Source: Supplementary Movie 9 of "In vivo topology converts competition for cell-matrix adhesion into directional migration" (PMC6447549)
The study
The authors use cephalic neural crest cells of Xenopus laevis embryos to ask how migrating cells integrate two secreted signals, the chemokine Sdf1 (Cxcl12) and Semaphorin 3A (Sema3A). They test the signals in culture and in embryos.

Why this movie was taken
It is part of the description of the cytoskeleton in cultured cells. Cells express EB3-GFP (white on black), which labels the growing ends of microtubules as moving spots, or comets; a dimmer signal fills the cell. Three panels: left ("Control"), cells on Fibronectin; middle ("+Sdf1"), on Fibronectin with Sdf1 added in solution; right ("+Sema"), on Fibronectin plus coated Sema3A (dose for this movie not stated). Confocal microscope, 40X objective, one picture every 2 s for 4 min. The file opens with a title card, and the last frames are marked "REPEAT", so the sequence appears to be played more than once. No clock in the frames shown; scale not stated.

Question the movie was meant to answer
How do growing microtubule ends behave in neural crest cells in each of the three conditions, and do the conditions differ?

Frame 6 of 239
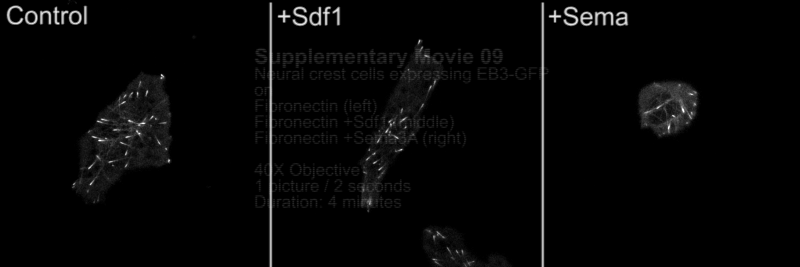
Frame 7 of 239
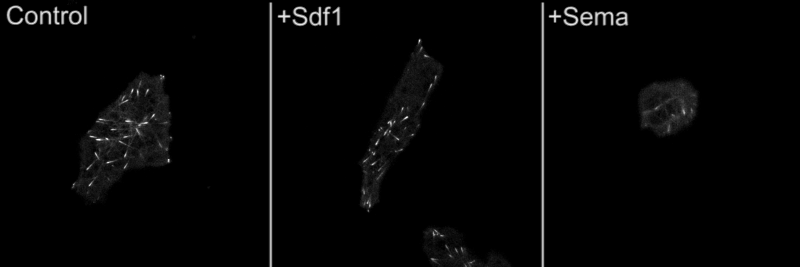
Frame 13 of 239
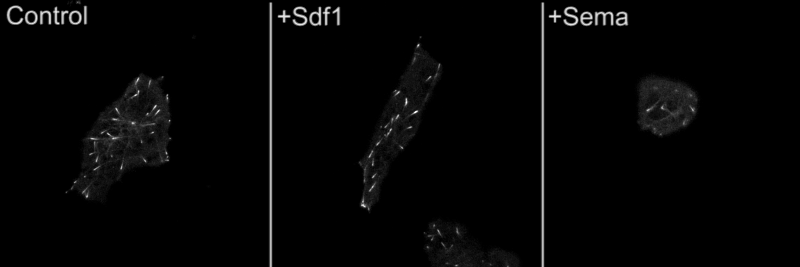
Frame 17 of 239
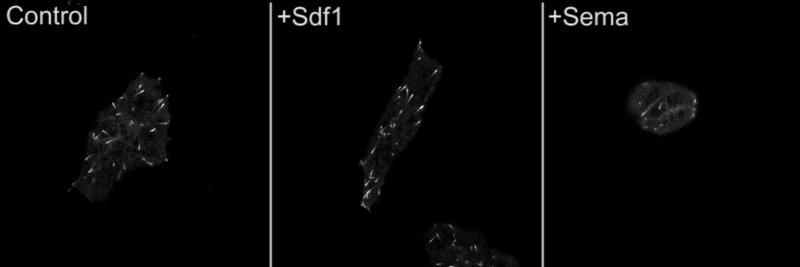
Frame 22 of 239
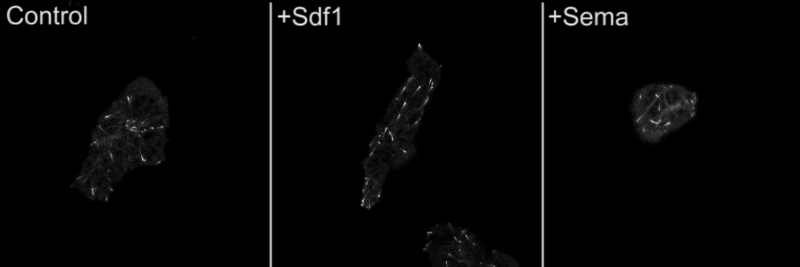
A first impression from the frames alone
One bulge circles the Sema3A cell about once a minute, ahead of its microtubules. Seen: a smooth haze-filled bulge runs upper shoulder, upper margin, flank, lower margin, opposite flank (frames 6-28), pauses, restarts at the same shoulder (36-60, broken), then runs again (60-107). It reaches the upper margin near 14, 76, 132 and 186 s. Its front moves about four times faster than comets grow, and EB3 spots enter only afterwards. Known: circus movements of blebs occur in dissociated amphibian embryo cells. Inference: membrane detaches at the leading side while cortex reforms behind; weak adhesion under Sema3A may let the wave run unchecked. The restart at one shoulder suggests a recurrent weak site, and the fairly regular interval suggests a cortical recovery time. It is unusual because the movie was made for microtubules, yet the strongest dynamic is in the cortex. One cell only.

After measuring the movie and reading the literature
A bleb runs around one rounded Sema3A cell
In the one neural crest cell shown rounded on the repellent Sema3A, a smooth bulge ran one way around the cell edge in two long runs at about 54 s per turn, and one shorter bulge in a second Sema3A cell, labelled for actin, left the old actin layer behind as a travelling bleb would; whether Sema3A causes this is untested.

First, what could not be tested: membrane, actin and myosin in the same cell, inhibitors, a rounded control cell, or more Sema3A cells. What follows rests on one Sema3A cell here and one in Movie 8.

The movie was made to show that Sema3A leaves microtubule growth alone. In its Sema3A cell the strongest motion is at the edge, and it is real. I outlined the cell in each of 119 unique frames and plotted radius against angle and time. A smooth outward step travels counter-clockwise on screen: about three quarters of a turn in frames 7-26, separate bulges in frames 37-60, then about one and a third turns in frames 60-96, and only local bulges afterwards. During runs it turns once in about 54 s and moves along the margin four times faster than EB3 comets. An analysis with no assumed speed finds one front spanning 340 degrees. The opposite edge stays still and area is nearly constant, so rocking, drift and focus do not explain it.

Several measurements go against the stronger wording. A global direction test is not significant. Run A does not predict later events, so this is not a steady clock, and restarts occur at different angles, against a single weak site. EB3 spots thin out behind the new edge for roughly half a minute, but the dip is borderline, partly geometric and not an exclusion.

The first reader said that actin at the front would refute a bleb. Movie 8 allows that test in a different Sema3A cell, for one event. As the bulge passes, actin near the edge falls from 1.04 to 0.71 of the cell median, the old cortex remains 9-13 pixels inside, and a new rim forms within about 4-7 frames. That is bleb behaviour. Carrying it to the EB3 cell is inference; I put a travelling bleb there at about 80%. Movie 8's stated duration and interval disagree twofold.

A front longer than 150 degrees occurs in 1 of 2 Sema3A cells and 0 of 5 other cells. This is too few to blame Sema3A, and an Sdf1 cell has a 144-degree front, longer than the 112-degree one in Movie 8's Sema3A cell. The paper shows weaker adhesion and spreading on Sema3A, which makes a permissive role plausible, but untested.

The paper does not mention blebs in text, supplement or review file; Fig. 4 and Supplementary Fig. 6 do not plot edge motion. The opened reviews and models cover blebs and their recovery, not this travel. Circus movements of amphibian embryo cells are, to my memory, classical, though I could not open those papers. This is an unreported case of a known kind.

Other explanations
1. Actin-driven lamellipodial or cortical wave (12%). For: actin was not imaged in this cell, and waves can circle a cell edge. Against: LifeAct is depleted, not enriched, at the advancing edge in the one Movie 8 event. 2. Whole-cell rocking, drift or focus change (4%). Against: opposite edge still, area CV 4.7%, travelling signal, no shift at the brightness step. 3. Unrelated successive blebs that look ordered (4%). For: the non-significant global direction test and the broken interval. Against: one connected front spans 340 deg with r 0.98. Rival for the cause, not the bulge: rounding, stress or weak attachment of any origin rather than Sema3A; cannot be excluded with 1 Sema3A cell per movie, and short travelling fronts also occur in an Sdf1 cell. Comet speed is normal (1.71 versus 1.63 px/frame), which gives no sign of a dying cell.

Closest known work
Nearest opened: PMC3989058 (keyword passages): review of blebs as pressure-driven expansion from the contractile cortex; same kind of protrusion, no travelling bleb in the passages found. PMC4632591 (opened): model of bleb retraction by cortex reforming inside (abstract); same recovery step, but axisymmetric and not travelling. What is left as new against these: a bleb that travels around a neural crest cell on Sema3A, filmed with microtubule ends. Opened without a relevant hit: PMC9337749, PMC3863412, PMC8553573, PMC4749172. Abstract only: PMC6391022, bleb inflation without total volume change. From memory, not opened and not found: circus movements of blebs in dissociated amphibian embryo cells (Holtfreter, 1940s, and later Xenopus and fish work); this is the true closest precedent and makes the phenomenon itself old. Searches for Sema3A with blebbing gave nothing relevant.

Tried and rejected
First view crops missed most of the cell; first segmentation crop cut off the cell top, redone. Global Fourier direction ratio: not significant. Steady phase-keeping clock: rejected. Whole-cell rocking: rejected by the opposite-edge test. Strict EB3 exclusion from the bulge: not shown. Sema3A specificity of short fronts: not supported, the Movie 9 Sdf1 cell has 144 and 112 deg components (r 0.82, 0.69). The radial kymograph is unreliable in elongated or spiky cells, so both absence and presence there are weak. Movie 12 is 3-minute explant imaging, unusable.

